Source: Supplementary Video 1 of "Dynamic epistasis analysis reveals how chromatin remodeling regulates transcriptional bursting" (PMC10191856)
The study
The authors image transcription of the galactose-inducible gene GAL10 in single living budding yeast cells (Saccharomyces cerevisiae), and test what chromatin remodelers such as RSC, the transcription factor Gal4 and preinitiation complex components do to its timing.

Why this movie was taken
It is the basic example of the live assay, in a cell that still has RSC (not depleted; controls got DMSO). 14 PP7 repeats sit in the 5' UTR of GAL10; PP7 coat protein fused to GFP-Envy (shown in grey) binds the PP7 RNA, so RNA gathered at the gene can be seen as a spot in the nucleus, over a background of unbound coat protein. The box marks the tracked GAL10 transcription site (red in the frames; the caption says green). Top left: maximum intensity projection; bottom: xz side view; right: yz side view. Widefield stacks of nine slices, 0.5 µm apart, every 15 s for 1 h after galactose addition, at 30 °C; the printed clock runs from 0 to 59 min. Scale bar 5 µm.

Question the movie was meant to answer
When, if at all, does signal appear at the GAL10 site after galactose is added, and how does it change over the hour?

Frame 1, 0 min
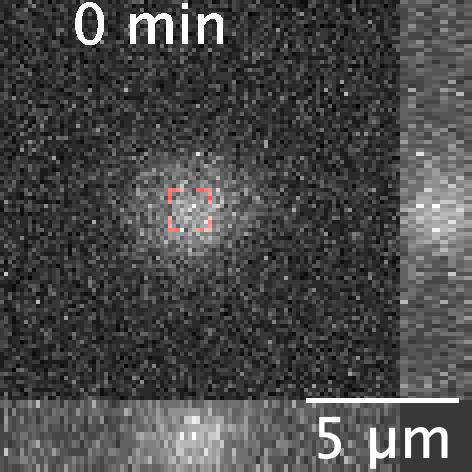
GAL10 appears silent at this moment, with no RNA detectably gathered at the gene. The coat protein forms only a diffuse haze across the cell, densest over a central region about 2.6 µm wide at half its brightness, which is probably the nucleus, slightly widened by blur. Inside the box no compact spot stands out from the grainy noise, and both side views show the same broad glow, so this is most simply unbound coat protein. The box therefore marks where the locus is tracked, not activity.

From other work, Gal4 can sit on its sites between GAL1 and GAL10 before induction, its activation domain masked by Gal80. Galactose lets Gal3 pull Gal80 away, and Gal4 then recruits coactivators and the preinitiation complex, which loads RNA polymerase II. RSC, present in this cell, slides or evicts nucleosomes to keep promoter DNA accessible. Because the PP7 hairpins lie in the 5′ UTR, each nascent RNA should bind coat protein soon after initiation and keep it at the gene until release; several polymerases together would make a bright spot.

The experiment asks how long this cell takes to start its first burst, and whether transcription then stays on or switches on and off. One or very few RNAs could still be hidden in this background.

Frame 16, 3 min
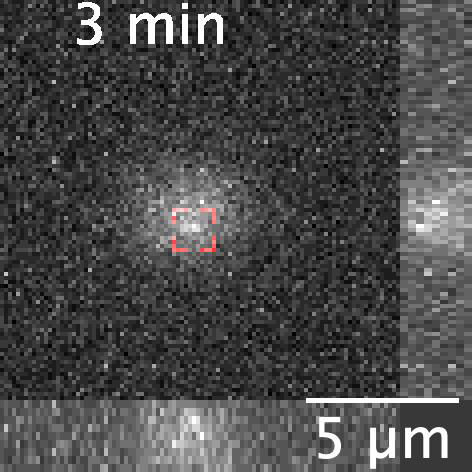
GAL10 is probably just starting its first burst. The coat protein stays diffuse at first, with only a weak flicker at about 2 min that does not last. From 3 min a small, compact cluster rises above the haze inside the box and holds at nearly the same place over four successive time points, so random noise is a less likely explanation. It is still faint, and later frames must confirm it.

The likely cause is a few polymerases leaving the promoter close together, each carrying a nascent RNA whose 5′ hairpins have bound coat protein. Such a short delay would suggest that galactose sensing, release of Gal4 from Gal80 and preinitiation complex assembly together took only minutes. In other work, long exposure to glucose delays GAL induction and makes it variable between cells (PMC5293160), so this cell was probably already derepressed, with its promoter accessible.

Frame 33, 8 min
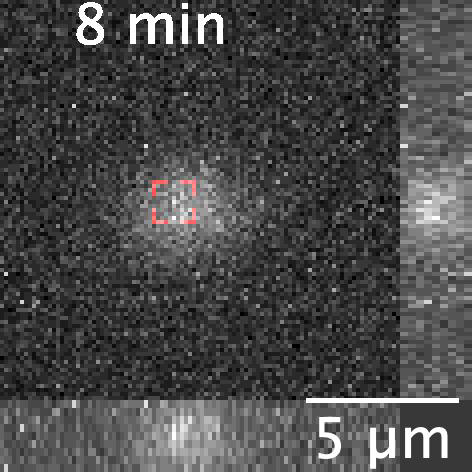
GAL10 has now clearly switched on, and it fires in short pulses rather than staying active. The faint cluster at 3 min becomes a sharp, bright spot by about 4 min, matched by a compact core in both side views, which confirms that the first burst had begun. By 5 min the site has faded almost into the haze, but a second, slightly weaker spot appears at about 6 min and is largely gone by 7 min. At 8 min the few bright grains in the box are too weak to call a new burst.

The gene probably loads a few polymerases close together, then pauses. Because the hairpins are near the 5′ end, each RNA should stay visible until it is released; in other work, transcribing a gene of about 2 kb takes roughly a minute, which fits losses this fast. The nuclear haze persists, so bleaching is an unlikely cause. Gal4 unbinding or preinitiation complex loss could end a burst, but this movie cannot tell which.

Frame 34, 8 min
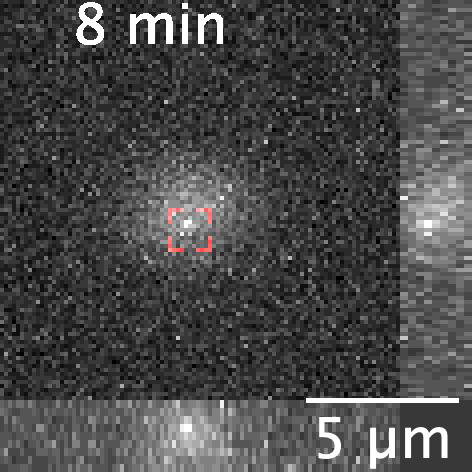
GAL10 is probably beginning a third burst, after a pause of about a minute. Within the same clock minute, the scattered grains at the tracked site give way to a small, compact spot with a sharp bright core. Its signal is well above the noise of the haze, but the spot is small and seen at one time point, so it may be only one or a few nascent RNAs with coat protein bound. The side views repeat the core, but they show the same image stack and so do not confirm it independently.

If it holds, the promoter has reloaded polymerase quickly, suggesting that Gal4 activation outlasts each pause and that only a later or reversible step lapsed, though this is a guess.

The tracked site also lies about 1 µm from its previous position, now toward one side of the nuclear haze. Chromatin does move within the nucleus, but with so little signal just before, that earlier position was uncertain, so the shift may be partly a tracking error.

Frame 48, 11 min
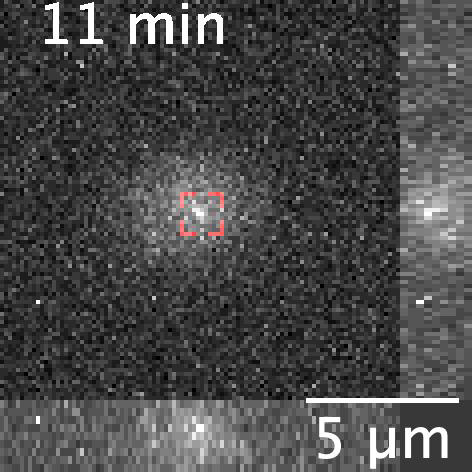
GAL10 is in its fourth clear pulse, so the gene keeps rising and falling rather than settling into steady output. The small spot at 8 min was a real burst: it persists and broadens later in that minute, stays bright to 9 min, and then weakens. From about 9.5 to 10.3 min only faint grains remain at the site, still slightly above the noise of the haze. A compact spot then returns within the 10th minute, is strong at 11 min, and is still present now, though somewhat less compact.

Because the signal never quite disappears between these pulses, a few RNAs may have bridged them, and they could be one burst with uneven polymerase loading rather than two. The latest signal has lasted a little over a minute, close to the estimated time for one RNA to be made and released. A single closely spaced group of polymerases could therefore explain it, without continuous reloading. The shallow gap suggests that the promoter remains competent between pulses, probably with accessible DNA and Gal4 bound or quickly rebinding, but neither is visible here.

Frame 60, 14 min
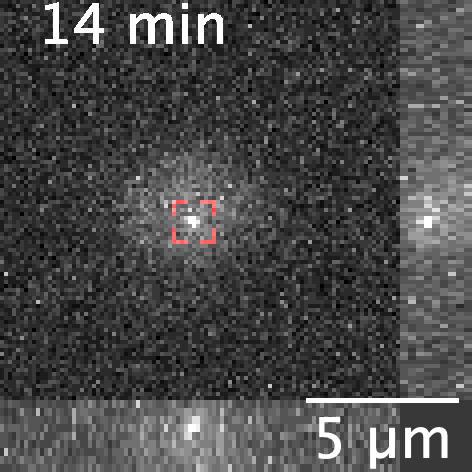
GAL10 has moved from isolated pulses into a longer active period, which probably requires new polymerases to keep starting before the earlier RNAs are all gone. The fourth burst weakens early in the 12th minute to a diffuse patch just above the haze. Within the same minute a bright spot returns, and it remains compact through 13 min and up to now, with a matching core in both side views.

This signal has lasted about two minutes, longer than the roughly one minute estimated for making and releasing one RNA. My earlier single-group explanation therefore no longer covers the whole 11 to 14 min period, and "rather than settling into steady output" was too firm. The dip could separate a fourth from a fifth burst, or reflect uneven loading within one.

Repeated initiation is probably supported by Gal4 staying bound or rebinding quickly. Slow release of finished RNA could also prolong the spot, but would not by itself explain the rebrightening.

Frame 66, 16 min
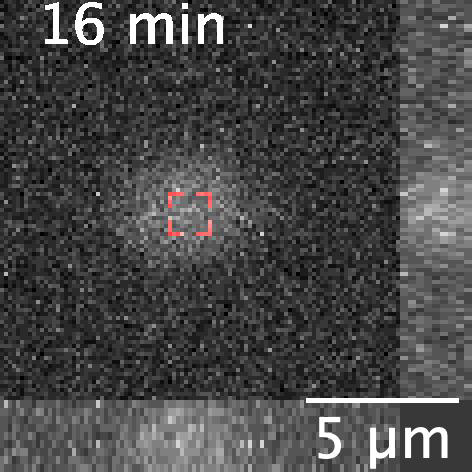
GAL10 has shut off again, ending the longer active period after roughly three minutes. The site is still bright and compact as the 15th minute begins, weakens about halfway through it, is barely above the nuclear haze as 16 min approaches, and is now gone. A few grains near 16 min do not form a lasting spot, and both side views now show only broad glow. Since the unbound coat protein remains, bleaching is an unlikely cause, and the spot lay within the imaged depth when last seen.

Most of the fade takes about 30 seconds and the rest up to another 30, so the last few RNAs were probably released close together. Because the 5′ hairpins keep an RNA visible until release, initiation must have slowed before the signal fell. If the one-minute estimate holds, loading began to fail at about 14.5 min and the last polymerase started at about 15 min or slightly before. The longer activity was therefore probably an extended or compound burst, not a switch to steady output. Loss of Gal4 or of a preinitiation complex component could explain the stop, but neither is visible.

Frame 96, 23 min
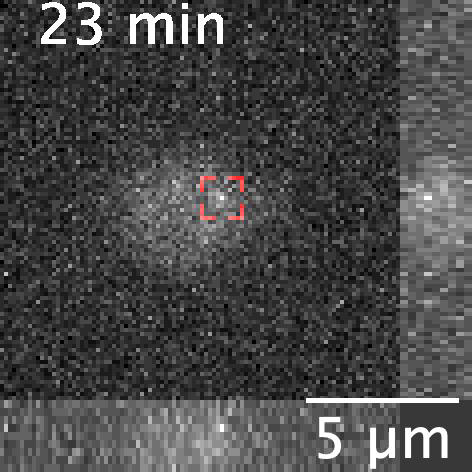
GAL10 has fired twice since the 16 min shutdown, then stayed silent for about three minutes, and is probably starting another burst now. A compact spot returns by about 16.5 min, and between 17 and 18 min it is nearly as bright as in the long active period, apart from one brief dip. It fades soon after 18 min. A second spot builds from about 19.3 min, peaks at 20 min and is lost by about 20.5 min. Only haze remains until the small spot now, seen at one time point, so perhaps only a few nascent RNAs are present.

The gap at 16 min lasted well under a minute, and this latest one about three. Promoter reactivation is probably a chance event, with variable waits for Gal4 binding or preinitiation complex assembly; one longer gap does not show that induction is weakening.

The coat protein has also become less concentrated in the nucleus. From about 10 min the centre of the haze dims, to roughly 70% of its starting level, while the signal nearer the cell edge and the total hold steady, so this is redistribution rather than bleaching. New GAL10 RNA probably carries bound coat protein into the cytoplasm, though changed import or a shifted nucleus could look similar.

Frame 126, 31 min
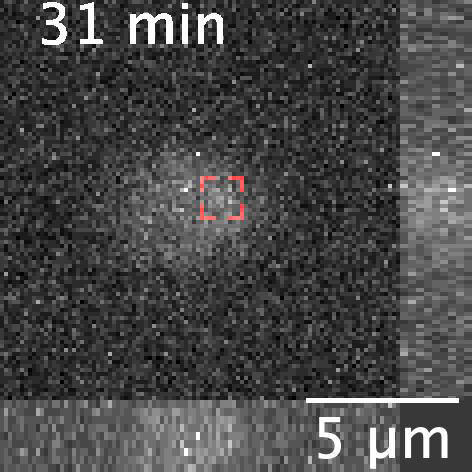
GAL10 is off again at 31 min, after one strong burst and several weaker signals. The spot that appeared just before 24 min was a real burst: by about 24.3 min it is as bright as the long active period before 16 min, but it fades through 25 min and is gone soon after, having lasted only about a minute and a half. The site is silent until 27 min. A weak signal then flickers just above the haze to about 29 min, with one small, sharp spot early on, and is lost by 29.5 min. A further small burst at about 30.5 min has now sunk into the haze. The isolated bright points outside the box are more likely noise than RNA.

The promoter therefore still reactivates within a few minutes, which suggests that galactose signalling and Gal4 activation persist. The strong burst shows that the gene can still load as many polymerases close together as before, and that the less concentrated coat protein still reports them. The smaller signals after it therefore probably mean fewer polymerases per burst, perhaps because the promoter lapsed sooner, though neither Gal4 nor the preinitiation complex is visible.

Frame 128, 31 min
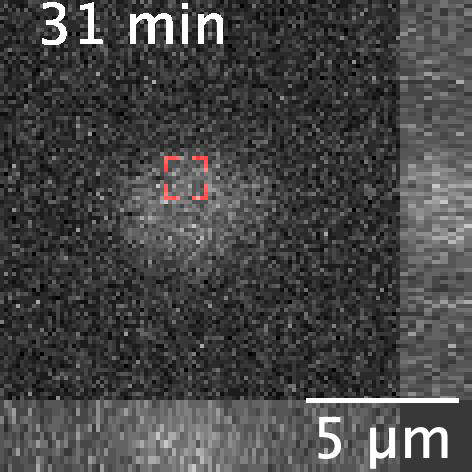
GAL10 stays off through the rest of the 31st minute, so the small burst at 30.5 min has ended and the gene is in another pause. No compact spot stands out at the tracked site, and the side views show only the broad glow of unbound coat protein. The isolated bright points from the start of this minute do not recur, which supports reading them as noise. A few grains deeper in the haze, outside the box, are too weak and scattered to call RNA gathered at a gene.

The silence has lasted under a minute so far, well within the range of earlier gaps, so it gives no reason to think that induction is failing. One or a few nascent RNAs could still be hidden in the haze.

The tracked position jumps by more than 1 µm within about 15 s while the haze stays roughly in place. With no spot to follow, this is probably tracking uncertainty rather than real movement of the locus.

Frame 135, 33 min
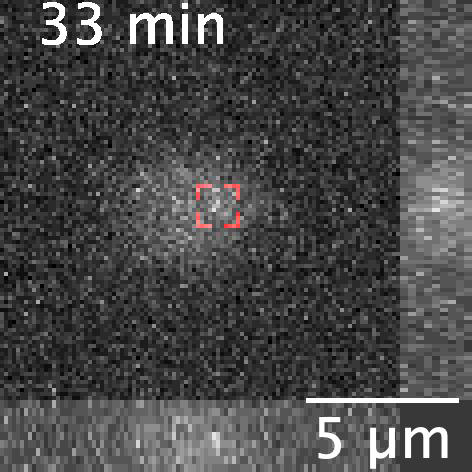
GAL10 is probably starting another burst after staying silent through the 32nd minute and into the 33rd. During that time the site shows only haze, and the isolated bright points in the nucleus change place from one time point to the next, so they are probably noise. Halfway through the 33rd minute a small cluster rises at the gene, slightly above the noise. It is faint and seen at only one time point, so it may be just a few nascent RNAs or a chance grouping of noise; the side views come from the same stack and cannot decide.

The pause since the small burst that ended at 31 min lasted about two and a half minutes, similar to the gap before 24 min. If the signal holds, the promoter can still restart after such a wait, which fits a chance reactivation step better than failing induction.

The box shifts almost 2 µm as the cluster appears, which supports the earlier view that its position was uncertain during silence.

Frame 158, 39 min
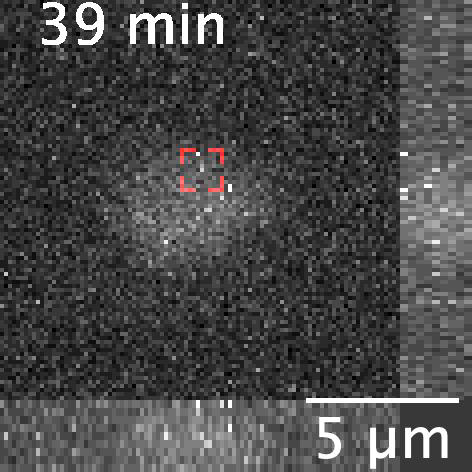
GAL10 has fired three times and is off again at 39 min. The faint signal at 33.5 min persists weakly for about a minute, so it was probably a few early RNAs. A bright, compact spot then stands at the gene from about 35.3 to 35.8 min, dims through 36 min and is gone by 37 min. A second sharp spot appears at about 37.5 min and fades within 15 to 30 s, and a third builds at about 38.3 min, peaks at 38.5 min and is lost by 39 min. The isolated bright points at 39 min lie at different depths, some at the edge of the stack, so they are probably noise; the box's jump of more than 1 µm is again probably tracking uncertainty.

The gaps before the second and third bursts last only about a minute or less, so the promoter probably stays competent between them and reloads quickly. The 35 min spot is about three-quarters as bright as the strongest early ones, which argues against a collapse in initiation. Variable bursts probably reflect chance differences in how many polymerases start before the promoter lapses.

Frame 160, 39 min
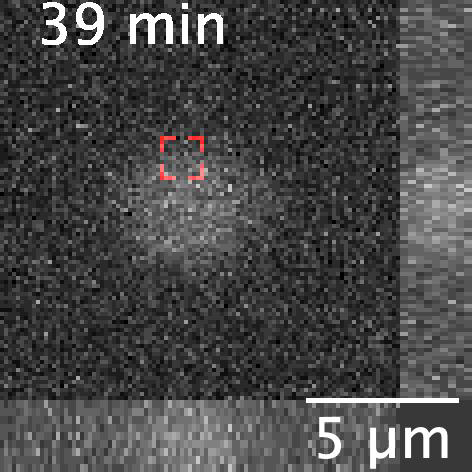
GAL10 stays off through the rest of the 39th minute, so the pause continues. No compact spot forms at the tracked site, and both side views show only the broad glow of unbound coat protein. Most of the isolated bright points seen earlier in this minute are gone within 15 to 30 s, which supports reading them as noise. One bright point outside the box reappears at nearly the same place, but without a spot-like core it is not convincing RNA.

Clear activity was last seen just before 39 min, so the gap is only about a minute. That fits the earlier pauses, so the promoter is probably waiting for another chance reactivation, not shutting down for good. The haze persists, so coat protein is still available to report new RNA, although one or two transcripts could be hidden in it.

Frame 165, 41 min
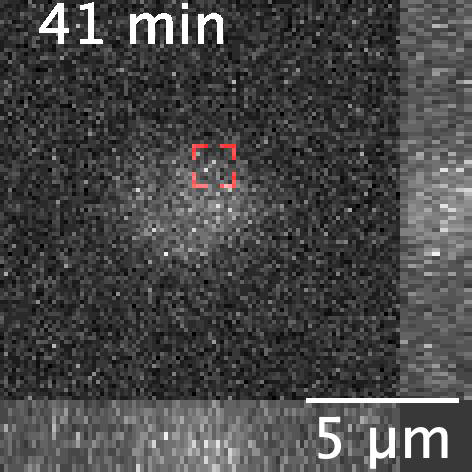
GAL10 stays off through the 40th minute and has probably not restarted by 41 min. No compact spot forms at the tracked site, and the bright points in the haze are isolated and mostly change place from one time point to the next, so they are more likely noise than RNA at the gene. At 41 min a few separate grains lie inside the box, but they do not merge into a spot, and the side views show scattered bright points rather than one core. One or two new RNAs remain possible.

Counting from the burst that ended just before 39 min, the pause is now a little over two minutes, within the range of earlier gaps. If reactivation is a chance step, such as Gal4 rebinding or preinitiation complex reassembly, such waits are expected without any loss of galactose signalling.

The box sits near the edge of the haze during this silence, so it may not mark the true position of the gene.

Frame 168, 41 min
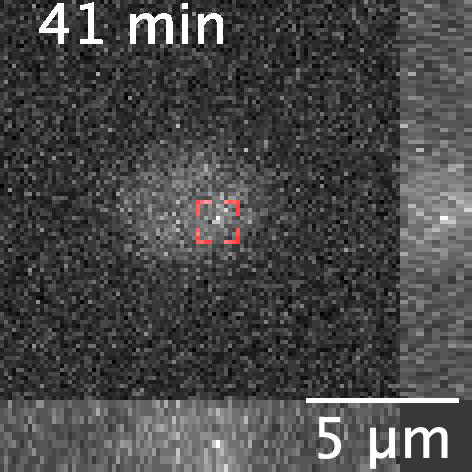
GAL10 is probably restarting at the end of the 41st minute, after a pause of about three minutes. For the next 30 s the tracked site holds only haze and the grains seen there do not persist. Then a small cluster appears near one side of the haze, clearly above the noise. It is still faint and seen clearly at only one time point, so perhaps one or a few polymerases carry coat-protein-bound RNA. Its bright core in the side views adds little, because those are projections of the same stack.

The box jumps almost 2 µm as the cluster appears, as at 33 min, so its earlier position was probably wrong during silence. Weak single points lay near the new position beforehand; they could be noise or a first RNA outside the box, so the start time is uncertain. If the signal holds, the pause was a reversible wait of ordinary length, probably for Gal4 or the preinitiation complex to re-engage.

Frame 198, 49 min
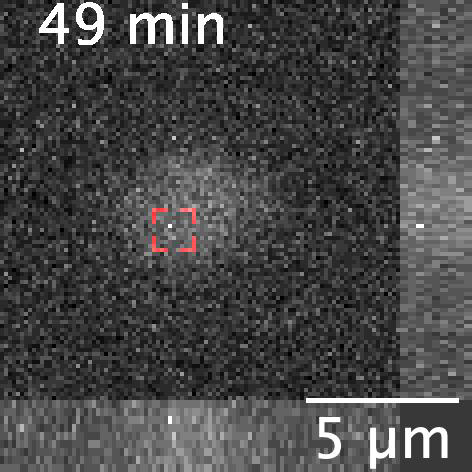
GAL10 fires one strong burst at 42 min and is then mostly quiet to 49 min. The 41 min cluster was its start: a bright, compact spot stands at the gene from 42 min, peaks at about 42.5 min close to the brightness of the early bursts, and fades by about 43.3 min. After that the site shows only weak signals, a faint patch from about 44.3 to 45.5 min and a slightly sharper one for about 30 s at 47.5 min. The bright point now is isolated and does not form a spot, so it is more likely noise than RNA.

The 42 min burst lasted a little over a minute, so one closely spaced group of polymerases could explain it. It shows that, after three minutes of silence, the promoter could still load several polymerases together, and that the coat protein still reports them well.

The six quiet minutes that follow are the longest stretch so far without a clear burst. The weak patches may be one or a few RNAs. A run of chance waits could explain the quiet, as could less frequent Gal4 binding or preinitiation complex assembly; bleaching is unlikely, because the total coat protein signal in the cell has not fallen.

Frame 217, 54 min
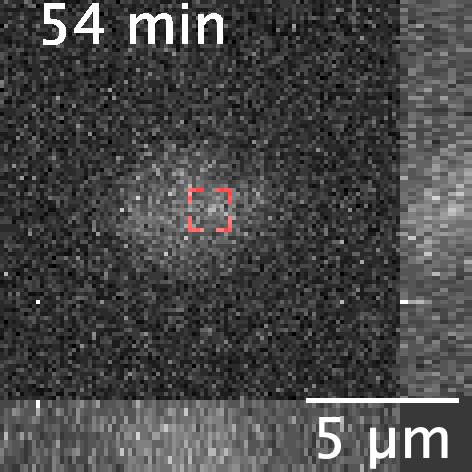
GAL10 stays mostly quiet between 49 and 54 min, with two small, brief signals. A faint cluster rises at the gene at about 50.3 min and is gone within 30 s. The site then shows only haze until just before 54 min, when a small but compact spot stands clearly above the noise. It has already dropped to a faint patch now, so it could be one or a few nascent RNAs, or partly chance noise.

No strong, lasting burst has appeared since about 43 min, far longer than the earlier pauses of up to about three minutes. An occasional long wait at a constant restart rate is therefore a weaker explanation. Either the promoter restarts less often or it loads fewer polymerases, perhaps through less Gal4 or preinitiation complex activity. In other work, Gal4 also switches on GAL80, whose product restrains it in a negative feedback loop (PMC3009516), but whether that acts here is a guess. Bleaching is an unlikely cause, since the total coat protein signal is unchanged, and although it is less concentrated in the nucleus than at the start, it reported the 42 min burst brightly at a similar level.

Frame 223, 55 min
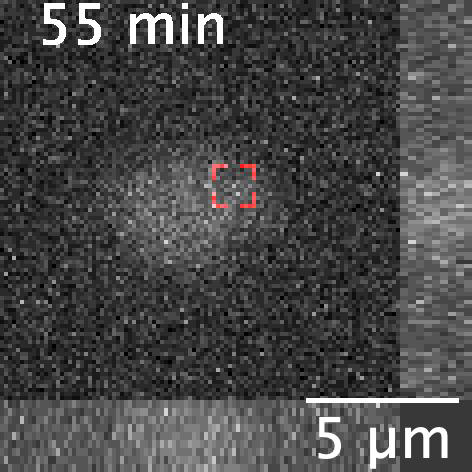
GAL10 is off by 55 min, after the small signal around 54 min flickers once more and ends. Early in the 54th minute only loose grains remain near the gene. Halfway through it two bright points stand side by side close to the earlier spot, slightly above the noise. They then thin into the haze before the 55th minute begins, and only separate grains remain now.

Noise alone would be less likely to return near one place, so this slightly strengthens the idea of one or a few nascent RNAs. From its first, compact appearance just before 54 min the signal spans about 45 s, close to the roughly one minute estimated for making and releasing an RNA. The case is still weak, because the signal is intermittent and the box may simply follow the brightest grains.

If real, the promoter can still recruit polymerase, so the quiet since 43 min is not complete shutdown. Few polymerases per burst would explain the faintness.

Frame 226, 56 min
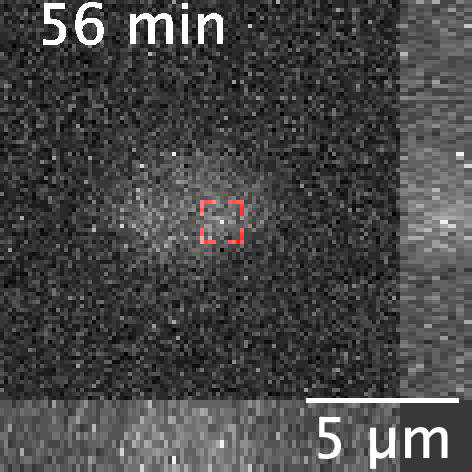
GAL10 stays off through the rest of the 55th minute and has not convincingly restarted by 56 min. The remaining grains at the gene sink into the haze of unbound coat protein within about 30 s, which fits the weak 54 min burst, if real, having ended with its last RNA released. At 56 min one bright pixel appears at the newly tracked position, over haze that is at most slightly raised around it. Similar single pixels appear elsewhere in the nucleus and outside it, so this is more likely noise than several polymerases carrying RNA, though one new transcript remains possible.

The box holds still while the site is silent, then jumps more than 1 µm onto this pixel. The tracker probably keeps its last position until something bright appears, so this jump is not evidence of chromatin movement or transcription. A lasting spot over the next minute would be needed to show that the promoter has reloaded polymerase.

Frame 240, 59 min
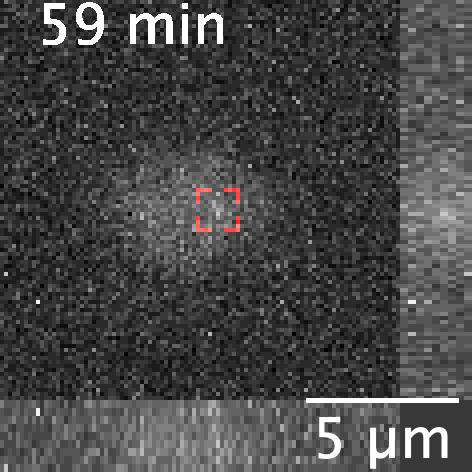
GAL10 makes one more clear burst at 57 min, so the promoter can still recruit several polymerases at the end of the hour. The single point from 56 min is gone later in that minute, as expected of noise. At 57 min a sharp, compact spot appears at the gene, about as bright as the 35 min burst; it weakens over the next 30 to 45 s and leaves faint grains at nearly the same place until about 58.5 min. That duration of roughly a minute to a minute and a half fits one closely spaced group of polymerases whose RNAs are made and released. The site is back in the haze by 59 min, and the faint grains there now are not a convincing restart.

Over the hour, this cell switched on GAL10 about 3 min after galactose, fired separated bursts to about 43 min, and then gave mostly weak signals apart from this burst. RNA was clearly present for roughly 10 of the first 15 minutes, about 6 and 5.5 of the next two quarters, and 2 of the last. The late bursts keep at least three-quarters of the early brightness, so the decline mostly reflects fewer restarts and shorter active periods. The total coat protein signal did not fall, so bleaching is an unlikely cause, and one cell cannot show what RSC contributes.

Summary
In this budding yeast cell, galactose turns on GAL10, which then makes RNA in separated bursts. From other work, Gal3 relieves Gal80 repression of Gal4, Gal4 recruits coactivators and the preinitiation complex, and RSC helps keep promoter DNA accessible. Nascent RNA binds PP7 coat protein and holds it at the gene until release. At 0 min only unbound coat protein is visible. RNA first gathers at about 3 min and forms a clear spot by 4 min. Further bursts follow at about 6, 8 to 9 and 11 min, then a longer active period from 12.5 to 15.5 min. The spot fades within 30 to 60 s, so initiation had probably stopped by about 15 min. The gene fires again at 17 to 18, 20, 24 to 25, 30.5, 35 to 36, 37.5, 38.5 and 42 to 43 min, with gaps from under a minute to about three minutes. After that signals are weak and rare, apart from one clear burst at 57 min. Meanwhile the coat protein becomes less concentrated in the nucleus. Each burst probably reflects several polymerases starting close together before the promoter lapses.

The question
The movie answers both parts for this cell. The site is silent at 0 min, RNA appears at about 3 min and is unmistakable by 4 min. It then switches on and off, with strong spots at 4, 13 to 15, 17, 24, 35, 42 and 57 min, and returns to haze at 16, 21 to 23, 26, 32, 40 and 55 min. RNA is clearly present for about 10 of the first 15 minutes but only about 2 of the last 15. Weak signals, such as those at 28, 45 and 50 min, lie close to the noise, so an exact burst count depends on the threshold. One RSC-containing cell gives no test of RSC.

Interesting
First, activity falls over the hour mainly because bursts become rarer and shorter. The bursts at 24, 42 and 57 min still reach about three-quarters or more of the highest early brightness, and total coat protein signal does not fall, so bleaching is unlikely. Gal4 also induces its own inhibitor Gal80, a known negative feedback (PMC3009516), which might restrain restarts. I am fairly sure of the decline in this cell but unsure of its cause; chance in one cell remains possible. Averaging many cells and blocking Gal80 induction would test this.

Second, the 12.5 to 15.5 min activity outlasts the roughly one minute estimated per RNA, after an early dip. Gal4 may stay bound while polymerases reload; slow RNA release is an alternative. I am moderately sure of renewed initiation. Faster imaging with Gal4 and a 3′ RNA label would separate these.

Third, from about 10 to 25 min the centre of the coat protein haze dims by about a third while the signal nearer the cell edge and the total hold steady. New GAL10 RNA may carry bound coat protein into the cytoplasm. I am fairly sure of the redistribution but not of the cause. A nuclear marker and a strain without the hairpins would test it.

Fourth, the active site lies near the middle of the haze at 13 min but about 1 µm to one side at 24 and 42 min. In other work, GAL genes move to the nuclear periphery when induced (PMC10287935). My confidence is low, because the spread-out haze no longer marks the nucleus. A DNA label plus a pore marker would test it.

